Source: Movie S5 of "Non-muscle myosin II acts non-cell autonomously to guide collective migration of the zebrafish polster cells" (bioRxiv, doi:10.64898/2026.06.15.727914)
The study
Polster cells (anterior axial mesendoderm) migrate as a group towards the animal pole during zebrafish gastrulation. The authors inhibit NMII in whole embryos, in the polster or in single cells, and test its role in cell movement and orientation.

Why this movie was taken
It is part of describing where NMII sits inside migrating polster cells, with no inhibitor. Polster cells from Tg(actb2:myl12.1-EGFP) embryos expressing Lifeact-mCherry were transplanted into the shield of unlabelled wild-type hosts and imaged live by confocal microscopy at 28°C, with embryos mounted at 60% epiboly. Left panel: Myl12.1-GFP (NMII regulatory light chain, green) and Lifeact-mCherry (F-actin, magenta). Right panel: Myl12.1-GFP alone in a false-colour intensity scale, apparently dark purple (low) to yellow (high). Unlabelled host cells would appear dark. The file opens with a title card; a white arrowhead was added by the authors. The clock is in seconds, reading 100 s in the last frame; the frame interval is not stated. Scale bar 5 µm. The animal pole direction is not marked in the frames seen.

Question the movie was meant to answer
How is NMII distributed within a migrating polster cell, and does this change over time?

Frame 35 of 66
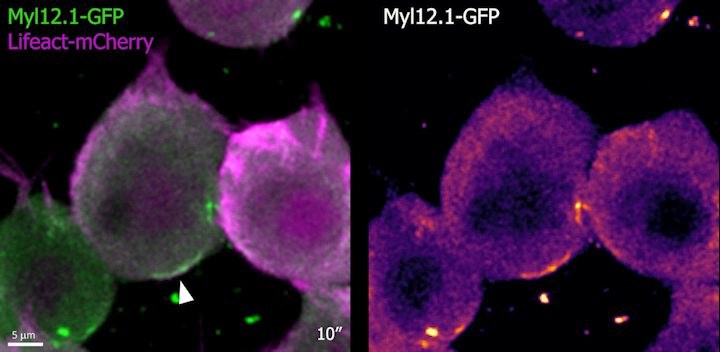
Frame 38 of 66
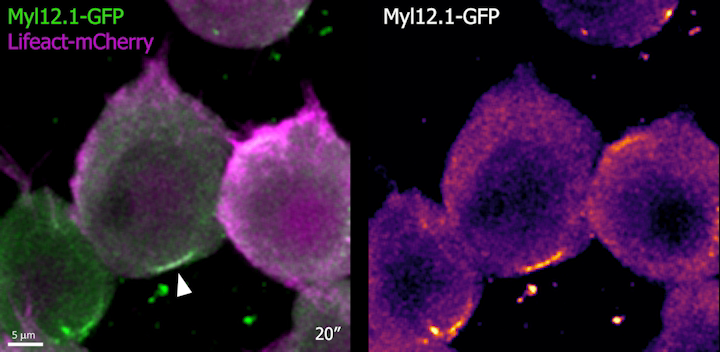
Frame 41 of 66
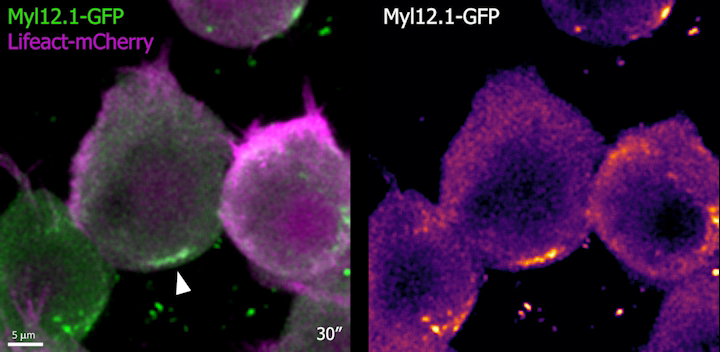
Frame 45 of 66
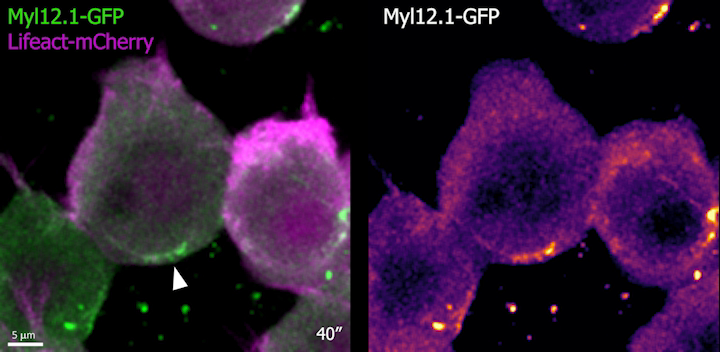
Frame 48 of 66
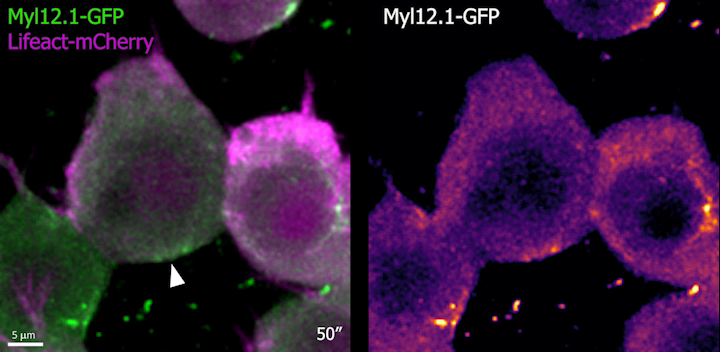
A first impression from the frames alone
One polster cell recruits NMII to its rear twice in 100 s, and the second, larger accumulation has less F-actin than the first. Seen: Myl12.1 forms a rear arc from 10 s, is strongest near 30 s, falls by 50 s, reappears at 60-70 s, forms a longer continuous arc at 80 s and fades by 100 s. Lifeact clearly overlaps the first band but is only weakly raised in the second, despite more Myl12.1. Established: NMII light chain can cycle quickly between soluble and filamentous pools, and contractile pulses occur in other cells. Inference: the rear may be an excitable contractile domain rather than a fixed cap. Motor loading may also be partly uncoupled from actin build-up, with the second pulse using a pre-existing network or a more efficiently loaded one. Two rises do not establish a rhythm.

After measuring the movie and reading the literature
Myosin gathers twice at one cell's rear
In one of three fish embryo cells measured, the motor protein myosin gathered at the back edge, thinned out and gathered again within 100 seconds, and the second time part of the band lay inside the visible cell edge; why it did so is untested.

What cannot be settled comes first. The movie is one plane, 11 images 10 s apart, without a membrane marker or a Rho sensor. Recruitment cannot be separated from movement in z, nor cortex detachment from a sloping cell surface. One cell shows the event.

Within that limit the myosin rise and fall is real in the pixels. Rear Myl12.1 excess reaches 9.2 at 30-40 s, falls to 5.1 at 60 s, reaches 17.5 at 80 s and falls to 7.0 at 100 s; thresholds of 1.3-1.8 and a second segmentation agree. Cytoplasmic GFP is steady through the trough. Nuclear section area drifts slowly and is largest in the trough, a sign of some z-drift that nevertheless does not follow the two surges.

The actin claim is weaker. Lifeact per Myl12.1 is lower at 60-80 s than in the first surge, on average, by three of three methods. Two methods find it back to the first level at 90 s; the third, which leaves out the deep part of the arc, does not. The comparison between cells changes its meaning: rear myosin has little Lifeact in the S6 cell (ratio 0.04-0.17 at 50-150 s) and in the S5 upper cell (mostly 0.13-0.21). A myosin band poor in Lifeact therefore looks ordinary, and the first surge of the pointed cell, the one in Fig. 5C, is the exception.

The still-frame reading missed that part of the second arc lies inside the outline, 3.0 um from the edge at 90 s, against about 1 um in the first surge, with dimmer cell outside it. Neither of two other measurable rear bands does this. Contraction drawing cortex away from the membrane is my preferred inference, but a tilted surface explains it almost as well. Edge retraction does not favour the second surge: steps of about 2.7 um in 10 s occur in both.

Generality is low: two clear surges in 1 of 3 measured cells. The S5 upper cell rises once; the S6 band dips shallowly and recovers. Two rises test neither rhythm nor excitability.

The paper reports rear accumulation with faster local retraction and shows this cell to 30 s only. The nearest known work is pulsatile Rho and myosin in retracting endothelial edges; rear myosin in zebrafish germ cells and cortex separation in this tissue are also known. What remains is a single-cell description of a second, partly internal surge.

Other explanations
1. Movement through the focal plane, or a sloping rear surface that makes the band look internal (about 35%). For: single plane, slow nuclear-area change greatest in the trough, dim outer zone. Against: nuclear area is almost as large at the 40 s peak (112 um2) as in the trough (110-115), so it does not follow the surges.
2. Motor partly uncoupled from F-actin only in the second surge, the first reader's idea (about 10%). For: lower ratio at 60-80 s in 3 of 3 methods, not recovered in method C. Against: recovered at 90 s in A and B. Also, actin-poor rear myosin is the rule in the two other cells: ratio 0.04-0.17 in S6 at 50-150 s and mostly 0.13-0.21 in the S5 upper cell. So the first, Lifeact-rich surge is the unusual one.
3. Rear bleb with cortex at its neck (about 15%; overlaps the best account). For: outer zone poor in Lifeact. Against: no outward bulge seen at 60-100 s.
4. Excitable pulses: possible, not tested by two rises.

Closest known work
Nearest: PMC11378911 (opened at passages): excitable Rho pulses drive edge retraction in cultured endothelial cells, with myosin II following. Same: repeated contractile events at retracting edges. Left as new: two surges in 100 s at the rear of one polster cell in the embryo, and the internal position of the second; a description, not a mechanism.
PMC7588466 (opened): zebrafish germ cells, myosin raised at the rear, helping retraction and likely starting rear protrusions; no repeated surge in passages read.
PMC2994655 (opened): prechordal plate cells, membrane separates from cortex in blebs; same tissue, no rear myosin imaging found.
PMC5010735 (opened): blebs and actin protrusions in mesendoderm; no rear myosin found.
PMC13042197 (opened): cyclic detachment and inward contraction of actomyosin in ascidian notochord; similar geometry, other system.
PMC8586027, PMC5865161, PMC5399299: abstracts only: myosin sitting inward of cortical actin; oscillating myosin in fly follicle cells.

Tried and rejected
Withdrawn from my first version: that retraction is fastest with the second surge (a check shows equal steps in the first); that actin firmly catches up by 90 s (2 of 3 methods); that S6 shows nothing alike (shallow dip and recovery). Not usable: fixed-centre unwrapping; fixed box outside the arc at 80 s, which fell in the gap; right-neighbour depths and late or early S6 depths, contaminated by other structures. Method B finds a deep-arc Lifeact excess of -0.01 at 70 s and 0.04 at 80 s, rising to 0.32 at 90 s. The false-colour panel agrees only weakly and saturates. No period was estimated. One wrong paper id opened and ignored.

